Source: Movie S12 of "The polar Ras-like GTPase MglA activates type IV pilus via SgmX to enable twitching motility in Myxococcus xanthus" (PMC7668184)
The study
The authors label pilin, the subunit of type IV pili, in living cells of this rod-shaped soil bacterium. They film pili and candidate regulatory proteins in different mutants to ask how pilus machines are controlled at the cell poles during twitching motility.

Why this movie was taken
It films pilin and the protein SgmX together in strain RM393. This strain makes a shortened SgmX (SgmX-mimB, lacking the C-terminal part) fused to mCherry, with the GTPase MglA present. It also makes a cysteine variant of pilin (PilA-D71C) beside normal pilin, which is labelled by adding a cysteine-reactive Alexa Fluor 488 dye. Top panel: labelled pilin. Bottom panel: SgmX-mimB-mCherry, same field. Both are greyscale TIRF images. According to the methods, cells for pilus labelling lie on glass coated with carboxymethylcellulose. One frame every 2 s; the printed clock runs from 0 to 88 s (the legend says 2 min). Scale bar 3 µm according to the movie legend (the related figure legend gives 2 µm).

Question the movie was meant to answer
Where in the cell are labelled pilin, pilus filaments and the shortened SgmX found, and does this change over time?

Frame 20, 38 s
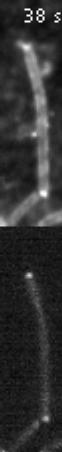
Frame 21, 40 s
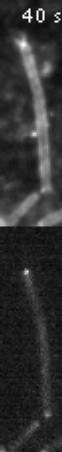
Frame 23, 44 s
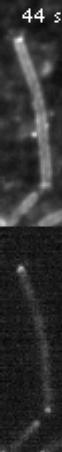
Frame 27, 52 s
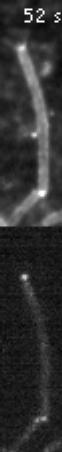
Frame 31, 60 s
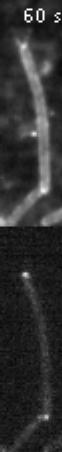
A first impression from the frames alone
Pilin at the rear pole may act as a brake: its loss goes with lunges, its gain with stalls or backing. The compact rear pilin focus collapses as the cell steps forward (frames 20-21) and becomes a tail at the lunge (frames 33-34). Rear pilin is low during steady advance (frames 37-39). It strengthens as the cell halts and backs up (frames 24-28), and again as the advance almost stops (frames 41-45). The front SgmX cluster changes little across these events. Inference: when both poles are armed, net speed may be set as much by rear pili letting go as by front pili pulling. There are exceptions: at frames 18-19 rear pilin brightens while the cell advances, and at frame 36 a bright rear band coexists with advance.

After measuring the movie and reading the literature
Rear pilin and speed: link fails overall
In one twitching bacterium with pilus machines at both ends, bright rear pilin went with stalls and backing for about 50 seconds, but the link was absent in the first 38 seconds and in 2 of 2 cells of the same strain in a second movie, so braking by rear pili is possible but not shown.

The link is seen in 1 of 3 same-strain cells measured, and in that cell only in the second half. The test that matters most, repetition, came out against it.

The S12 cell carries shortened SgmX at both poles and moves in jerks. I followed its poles in the SgmX channel, so motion is measured without pilin. Cell length is constant and the background still; the lunges and the backing are real.

In frames 20-45 the first reader's description mostly holds. Rear pilin falls from 1.83 to 1.03 of body level at the lunge of frames 20-21, climbs to 2.0 while the cell backs, falls to 0.92 at the fastest lunge, stays near 1.0 during advance and rises as the cell almost stops. Rank correlation with velocity is -0.69 over 25 steps and -0.76 over 12 steps clear of the neighbour. Rear pilin is high at 4 of 4 backing steps and low at the 3 strongest lunge steps, though it falls within only 2 of those 3.

Against it: frames 1-20 give -0.02 and the whole movie -0.21, with fast advance under bright rear pilin, although saturation and neighbours blunt that part. In S13, 0 of 2 cells show it; rear pilin falls in 3 of 8 lunge steps and is high in 3 of 8 backing steps. Clusters there are weak, so this is a weak negative. One usable S5 cell shows nothing. In wild-type S1 and S3, by eye, advancing cells have no rear focus.

Cause is untested. Rear SgmX and the body near the rear pole dim in step with rear pilin; allowing for both leaves -0.33. The rear tip lifting from the TIRF field may therefore explain much. A front pilin dip with a blob ahead of the pole at frame 24 allows loss of front grip as well. Neither changes nor lags show that rear pilin comes first. The cluster is a pilin pool, not a count of attached pili; in S3 it persists in a nearly still cell.

The source paper shows this cell in Fig. 4E and reports bipolar activation, but not rear pilin against speed (also Figs 1, 3 and S7). The companion paper already interprets bipolar piliation as a tug-of-war (PMC7519303). What remains is one unrepeated record that fits a known idea. Many isolated cells, faster frames and a height marker would decide.

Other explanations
1. TIRF geometry, about 30%, may add to the first: rear tip lifts or tilts when the cell jerks forward and settles when it backs. For: rear SgmX dims with rear pilin (0.50) and goes with v (-0.55) in frames 20-45; near-rear body brightness goes with v (-0.60); removing both leaves -0.33. Against: removing either alone leaves -0.50; frame 36 has bright pilin with the dimmest rear SgmX. Untested: no height marker.

2. Loss of front grip or recoil at the backing, about 15%: front pilin has a local low (1.34) at frame 24 and a blob lies ahead of the front pole in that one frame. Against: front pilin is back to 1.80 at frame 25 while backing goes on; no overall front relation. One episode only.

3. Neighbour overlap or contact, about 10%: pole-to-pole distance 5-10 px at frames 26-33. It inflates brightness and may hold the cell. Against: isolated frames keep the relation; brightening starts before contact.

4. Chance or choice of window, about 10%: one cell, few episodes, window chosen after looking; best-window p 0.016 but whole movie p 0.17.

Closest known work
Nearest: PMC7519303 (opened by search words), companion M. xanthus study. Same: cells with type IV pili at both poles have both poles active, reverse often without Frz, show little net displacement, interpreted as a tug-of-war in which the winning pole leads. Differs: electron micrographs and cell tracks in mglB and MglA mutants, no pilin followed at the rear of a moving cell in seconds. Left as new: one second-by-second record in SgmX-mimB, unrepeated. PMC7668184 (source, opened): same cell, no link to speed. PMC11580455 (opened by search words): no rear braking in passages seen. PMC5385500 (abstract opening only): model of P. aeruginosa twitching, not read.

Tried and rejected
Stage drift, cell stretching and repeated frames: rejected. Front pilin or front SgmX as driver in S12: no relation. In S13 cell 3 front pilin goes weakly with v (+0.31, shift p 0.037), an unplanned result that favours the front over the rear. Lead or lag up to 4 frames over the whole movie: rear pilin did not pass at any lag. Change of rear pilin as predictor: no relation. Neighbour overlap as the whole explanation: rejected in isolated frames. TIRF lift as the whole explanation: not rejected; link drops to -0.33 with both controls. S5 tracking failed in two cells and partly in a third; not used. In S5 the 12-frame stretches gave -0.57/-0.48 and 0.65/0.60 for the two poles, too short and opposite in sign. Scale: bar most likely 2 um (inference from S1 and S13 bars).

